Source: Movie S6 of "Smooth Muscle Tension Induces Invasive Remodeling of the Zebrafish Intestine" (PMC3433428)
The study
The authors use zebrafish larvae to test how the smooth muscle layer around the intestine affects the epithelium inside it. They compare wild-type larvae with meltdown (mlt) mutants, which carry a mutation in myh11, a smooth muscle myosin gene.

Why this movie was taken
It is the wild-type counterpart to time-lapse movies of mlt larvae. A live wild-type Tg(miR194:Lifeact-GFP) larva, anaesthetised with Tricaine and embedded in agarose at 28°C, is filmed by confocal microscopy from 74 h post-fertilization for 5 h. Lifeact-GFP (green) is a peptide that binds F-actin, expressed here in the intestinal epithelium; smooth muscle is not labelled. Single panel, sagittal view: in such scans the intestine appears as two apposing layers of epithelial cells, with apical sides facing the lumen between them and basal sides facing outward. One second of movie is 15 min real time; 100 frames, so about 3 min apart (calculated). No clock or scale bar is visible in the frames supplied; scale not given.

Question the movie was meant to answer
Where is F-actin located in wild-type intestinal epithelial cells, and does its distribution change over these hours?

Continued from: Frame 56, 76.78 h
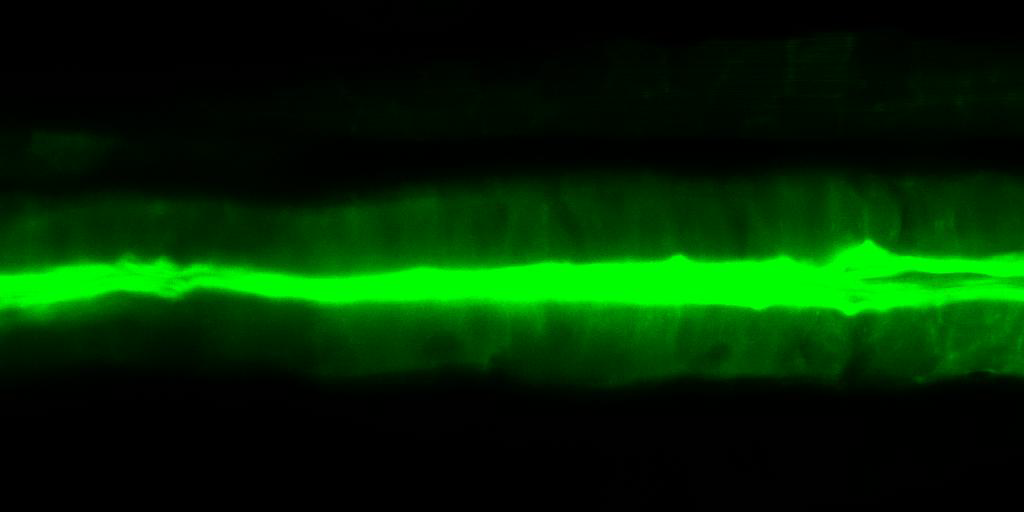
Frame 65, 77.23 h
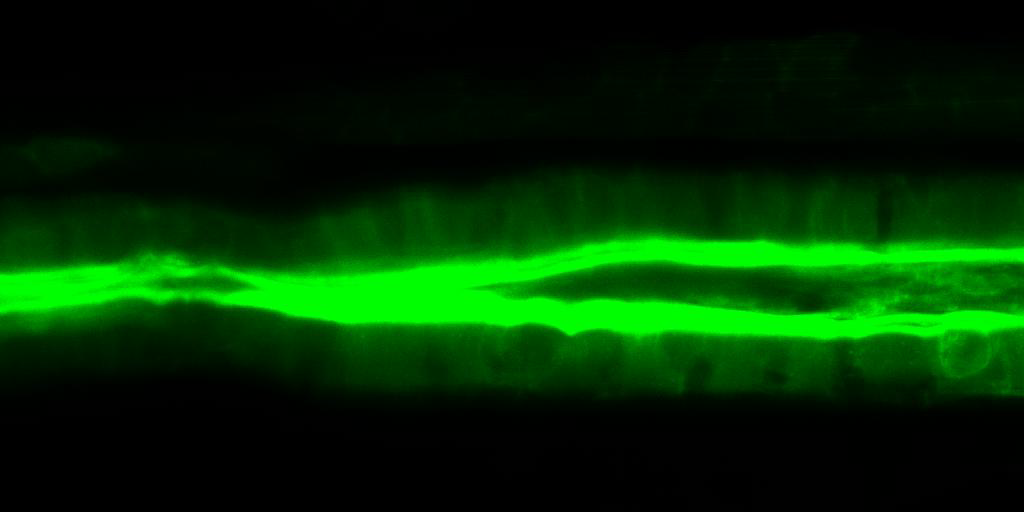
Another epithelial cell rounds up, probably for mitosis, in the layer opposite the dim cell and near the field edge. A faint rounded profile at 76.83 h becomes a sharp cortical Lifeact-GFP ring against the apical band by 76.98 h and stays round for about 12 min. By 77.23 h the ring is smaller and dimmer, lying just basal to the apical band. No furrow or daughter pair is visible, so this could be early division or a focal shift. The division peak beside the dim cell flattens by about 77.03 h and the dim cell widens again, as expected if the daughters re-elongate and stop squeezing it.

The lumen opens slowly and unevenly, then parts widely between 77.13 and 77.23 h. Both apical surfaces move outward more than the basal ones along the open end, so cells shorten, supporting reversible height change as muscle relaxes or fluid returns. Apical actin polarity persists without basal actin-rich protrusions.

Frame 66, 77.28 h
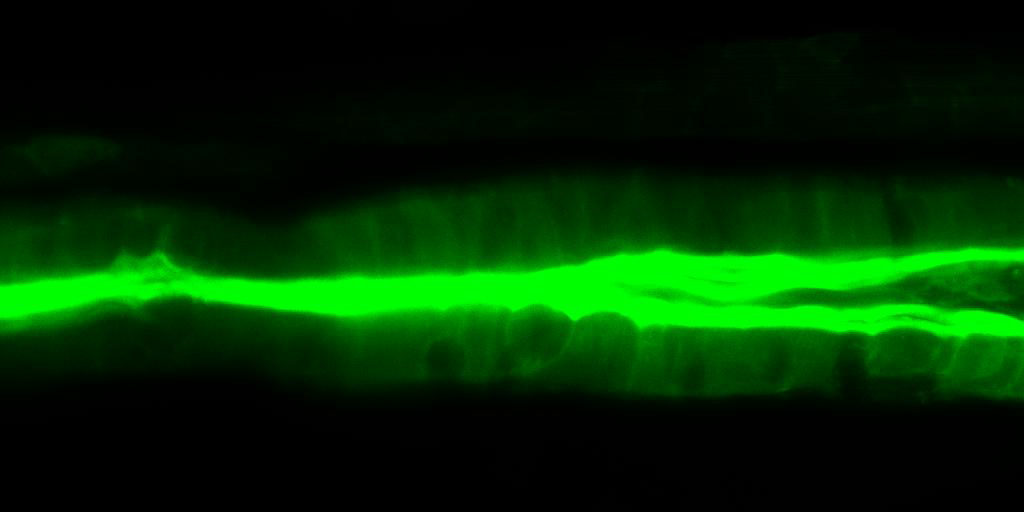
The gut squeezes most of its lumen shut again within about 3 min, reversing the wide opening just before. The small pocket at the narrow end closes, the merged stretch lengthens, and only the far end stays clearly open. Both apical surfaces move inward while the basal surfaces shift little, so the cells again grow taller. A sharper basal dent on the side of the dim cell, over the closed stretch, would fit local circular contraction, but the muscle is unlabelled. The apical band next to the slit thickens around fine dark gaps, probably folded apical membrane rather than new actin.

In the opposite layer, two adjacent cells dome toward the lumen, with a Lifeact-GFP peak between them. One has a rounded outline edged by cortical Lifeact-GFP, so mitotic rounding is likelier than compression alone. Near the field edge, two domed profiles replace the sharp ring. Each is about as wide as the ring was, so they are more likely the earlier rounded cell and a neighbour than its two daughters; focal shift remains possible. No basal actin-rich protrusions appear.

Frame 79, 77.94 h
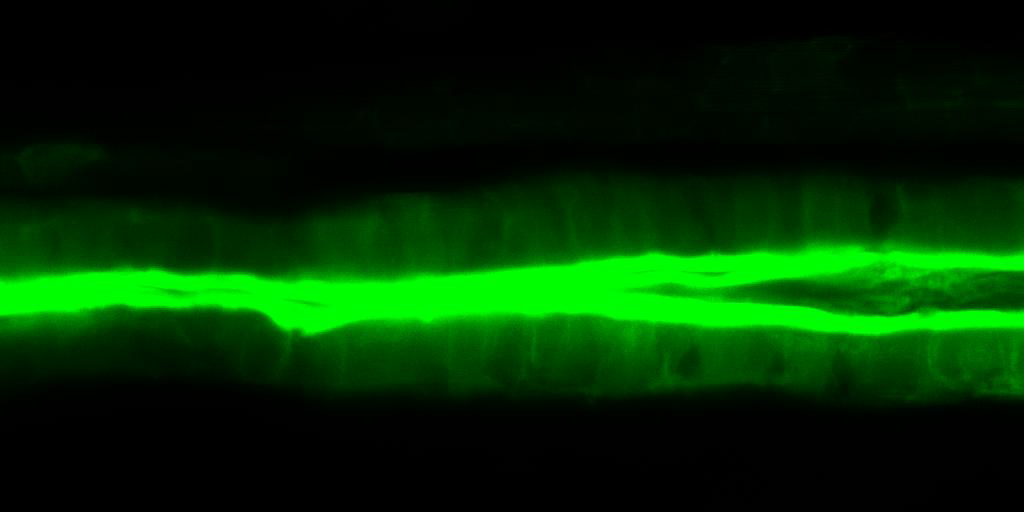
Two epithelial cells complete what look like full divisions, in the layer opposite the dim cell. Near the middle, one of the domed cells becomes a nearly complete cortical Lifeact-GFP ring by 77.38 h. Six minutes later a split apical spike over a lateral line lies between two small round profiles, as expected for a furrow closing toward the lumen. The spike becomes a deep wedge by 77.64 h and is almost flat by 77.84 h, probably as the daughters re-elongate. Near the field edge, a second ring at 77.38 h is replaced at 77.48 h by two small round profiles with a bright F-actin focus between them, then by an apical notch over a lateral line.

In the same layer at the narrow end, a dim cell domes into the lumen from about 77.33 h between two apical peaks. At 77.54 h it shrinks within 3 min to a small notch set in bright actin, which soon fades. A furrow seen end-on would fit, as would a cell leaving the sheet; no shed cell is visible. A new groove nearby persists above a faint lateral line.

The lumen opens and closes repeatedly, shutting along most of its length at 77.43 h, when the basal surface steps inward, and again at 77.89 h. Apical polarity persists, without basal actin-rich protrusions.

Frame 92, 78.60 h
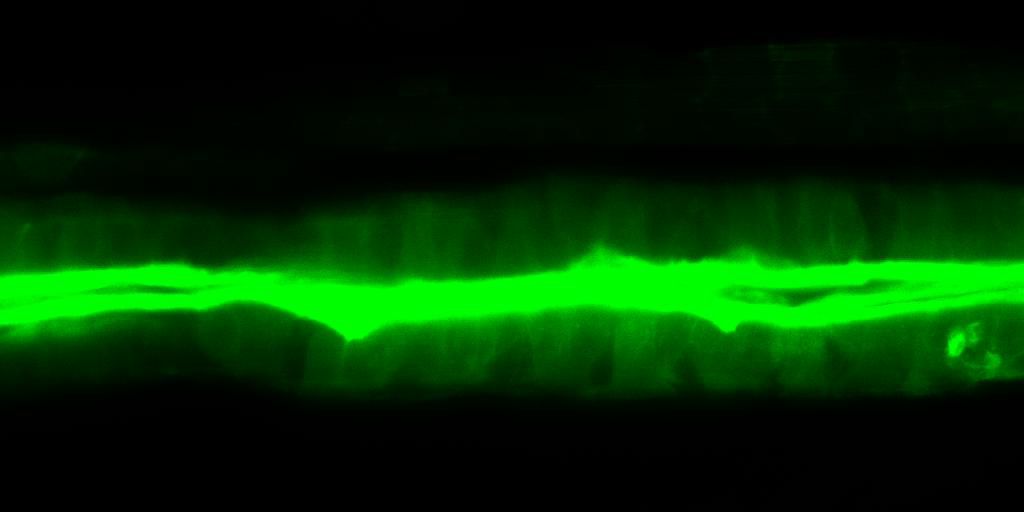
An epithelial cell beyond the closed middle divides, and the two frames of its cleavage show the order of furrow closure. From 78.14 h cortical Lifeact-GFP edges a broad, bright cell there. At 78.34 h an F-actin plate spans it nearly from its basal end to the apical band, with rounded profiles on both sides; 3 min later the basal end of the plate has receded and a bright wedge hangs from the apical band between two round daughters. This fits basal-to-apical ingression. By 78.60 h the wedge is shallower over a lateral line.

In the basal half of the same layer, near the field edge, a dark space is edged by faint Lifeact-GFP by 78.39 h and looks tent-shaped at 78.49 h. At 78.55 and 78.60 h intense, uneven clumps, some ring-like, lie there. They differ from the even cortex of rounded cells beside the lumen. Because the reporter is epithelial, a dying epithelial cell breaking up, perhaps engulfed by neighbours, is likelier than a motile immune cell, but a structure entering focus could also explain them. No protrusion across the basal boundary is visible.

The lumen shuts by 78.09 h, reopens along its end by 78.39 h, then stays nearly shut to 78.60 h. The dim cell is broad again.

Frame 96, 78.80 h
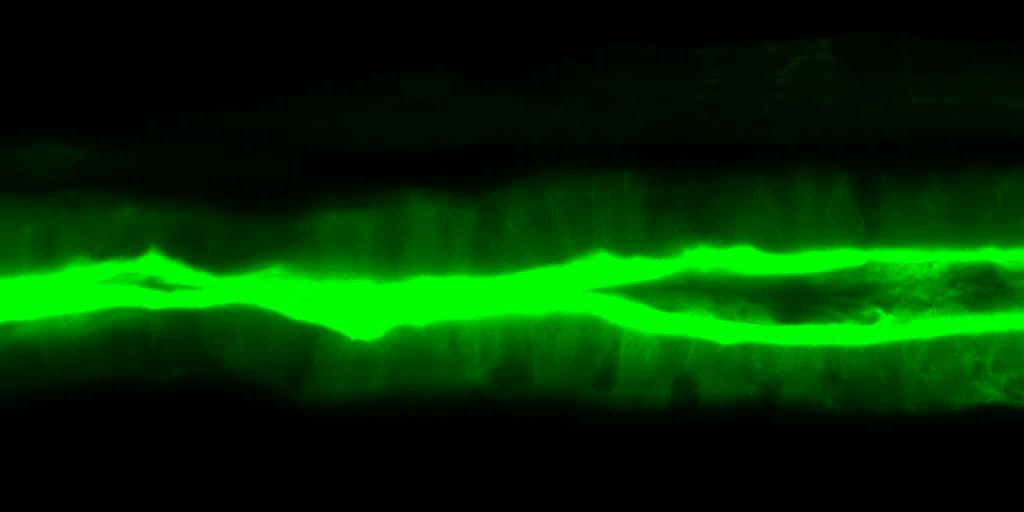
The intense basal F-actin clumps prove short-lived: within about 3 min they give way to faint specks, and by 78.70-78.75 h thin Lifeact-GFP outlines surround several rounded dark spaces there. A dying epithelial cell fragmenting into vacuole-like pieces would look like this, and the epithelial reporter makes a passing immune cell less likely unless it carries engulfed material. The change is too fast to show clearance, and the structure may simply have left focus as the wall moved. Apoptosis or engulfment remains unproven, and no actin-rich protrusion crosses the basal boundary.

The lumen beside this site opens by 78.70 h, narrows slightly, then parts widely by 78.80 h, while the middle stays shut. The apical surfaces move outward more than the basal ones, so cells shorten slightly, as expected with local muscle relaxation or fluid entry. The small apical peak along the opening stretch flattens, consistent with stretching. The wedge in the closed middle becomes blunter, as expected if the daughters on either side re-elongate. In the dim cell's layer, a new apical peak forms over the far pocket from 78.75 h, its cause unclear.

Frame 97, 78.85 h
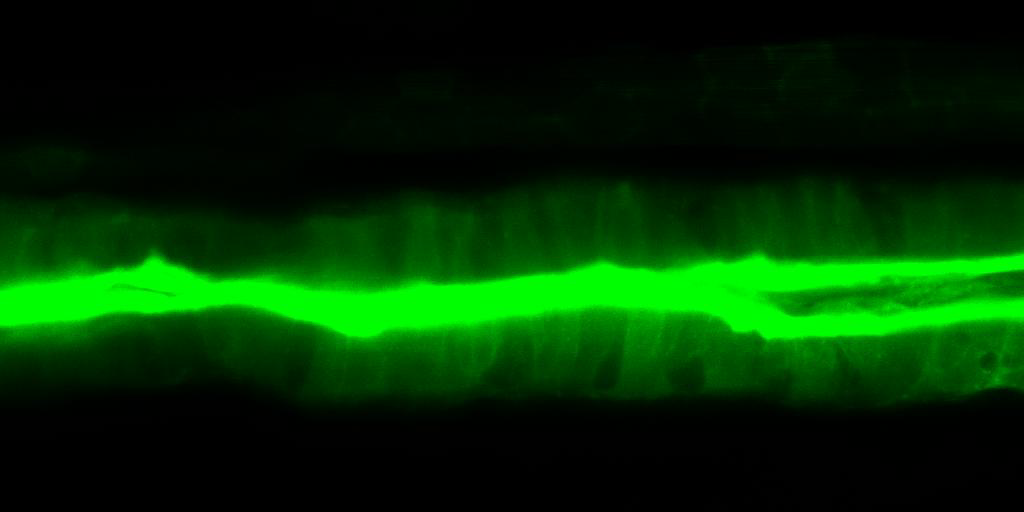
The gut squeezes shut the stretch that had just opened, again within about 3 min. The closed middle extends toward the still-open end, where the lumen narrows, and the far pocket shrinks to a fine slit. Both apical surfaces move inward along the closing stretch. In the layer opposite the dim cell, the basal boundary also moves in, but less than half as far as the apical surface over most of the stretch, so cells become about a tenth taller. Dark oval areas within these cells, perhaps nuclei, also shift toward the lumen. Local circular contraction or fluid loss could drive this, but no matching basal dent marks a contracting site.

The advancing closure leaves a stepped apical edge where that layer bends away to form the open lumen. Its two notches appear with the bend, so buckling at cell borders is likelier than division, and the thicker merged band need not mean new actin. The peak over the far pocket persists, as does the blunt wedge left between the recent daughters in the middle. Near the field edge, the cluster of outlined dark spaces is reduced to one small ring with specks; focal shift remains possible. No actin-rich protrusion crosses the basal boundary.

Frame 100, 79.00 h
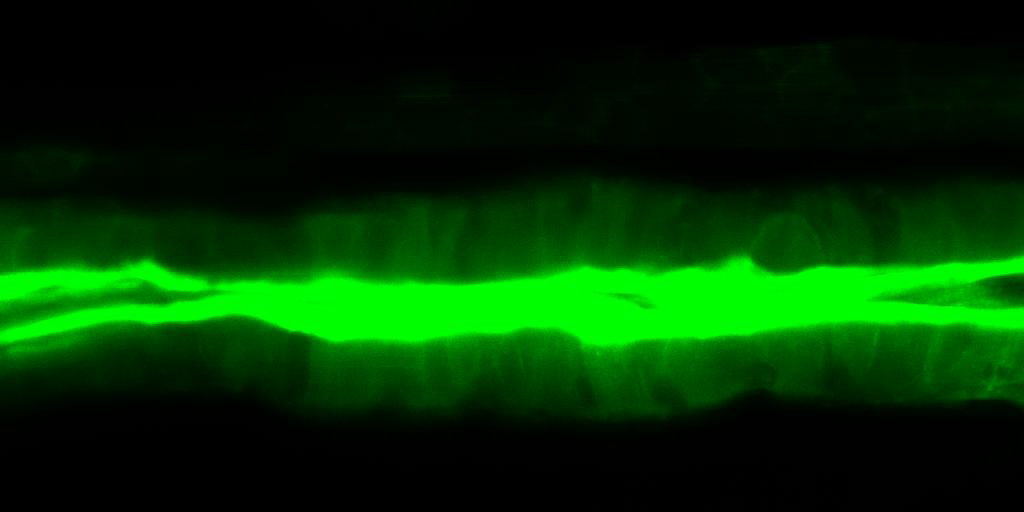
An epithelial cell in the dim cell's layer appears to round up for mitosis as the gut squeezes beside it. At 78.95 h only shallow apical notches flank a small peak there. About 3 min later, a faint cortical Lifeact-GFP ring encloses a rounded cell that bulges the apical band toward the lumen. No furrow is visible, and a focal shift could have brought the cell into view.

The lumen beneath it stays open until 78.95 h, then shuts within 3 min, leaving only its far end open, while the pocket at the opposite end parts widely. Contents may be shifting along the gut, although the middle looks shut apart from a fine slit. A basal dent in the opposite layer, along the closing stretch, fits local circular contraction. The wedge in the closed middle flattens, as expected if its flanking daughters have re-elongated.

Near the field edge, the small basal ring gives way to specks and thin strands, its identity still unresolved. After 5 h, the strongest F-actin remains apical, with no visible protrusions crossing the basal boundary.

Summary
The intestinal epithelium is a tube of polarised columnar cells whose F-actin is concentrated at the apical surfaces facing the lumen. The wall flexed throughout the 5 h, opening and closing the lumen, often within one 3 min interval (for example, wide at 76.53 h, largely shut at 76.58 h). Intermittent contraction of the unlabelled smooth muscle or shifting fluid probably drives this; focal drift may add to it. Movies from the same study with labelled muscle are described as showing no contraction in wild type at 72 h but peristalsis at 76 h, so muscle activity probably begins around this period. Throughout, cells became taller on closure and shorter on opening; these height changes took up nearly half of the change in apical separation, and movement of the layers the rest.

Within this moving sheet, some cells rounded up against the lumen with cortical Lifeact-GFP. Seven probable divisions followed, at 74.45-74.66, 75.21-75.46, 76.02-76.12, 76.42-76.78, 77.33-77.64 (middle), 77.38-77.48 (field edge) and 78.14-78.49 h, with F-actin between the daughters. Three other domed cells shrank to a small apical notch within 3 min (74.76, 75.97, 77.54 h); these may be furrows seen end-on or cells leaving the sheet. Another rounded cell at 79.00 h had no visible furrow. Brief F-actin clumps near the basal side at 78.55-78.60 h remain unexplained. Apical polarity persisted to the end.

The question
F-actin lies mainly along the apical surface, with much fainter signal at lateral borders and basally. This movie answers the location question clearly; 74.00, 76.53 and 79.00 h show the same polarity. It answers the question of change partly. No lasting basal actin appeared, and no actin-rich protrusion visibly crossed the basal boundary: the same count of bright foci outside the apical band averages about 2 per frame here and about 23 in the mlt movie of the same age. Transient exceptions were the cortex of rounded cells, the furrows and the clumps. The apical signal did change: in the closed middle the saturated band nearly doubled in thickness over 5 h while cell bodies dimmed, and separate bands also widened between 75.4 and 78.8 h. Apposition alone does not explain this. Brush border growth, apical reporter gain or drift toward a grazing section could, and saturation hides which. One wild-type larva cannot show what the mutation changes.

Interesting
1. Cells divide at the lumen, and the furrow probably closes apically. F-actin between the daughters lay at mid-height at 74.61 h, or almost the full cell height at 78.34 h, and was concentrated at the apical band 3 min later. Closing last at the lumen could keep the barrier sealed during division. Mitotic cells are counted in wild-type gut at 72 h (PMC3110806). I am confident of division and fairly confident of direction. Histone and junction markers in fast z-stacks would test both.

2. Cell height changes reversibly as the lumen opens and closes, even under Tricaine. The epithelium may absorb muscle load elastically, without lasting basal actin remodelling. I am fairly confident of the shape change, but unsure of its cause. Imaging labelled muscle and membranes in volume, with and without a contraction blocker, would separate contraction from fluid shift and drift.

3. F-actin clumps formed around a dark space in the basal half of one layer at 78.55-78.60 h, then gave way to specks and several outlined dark spaces. Since the reporter is epithelial, a dying epithelial cell fits better than an immune cell; a structure crossing focus is also possible, and confidence is low. Apoptosis and leukocyte reporters with z-stacks would distinguish them.

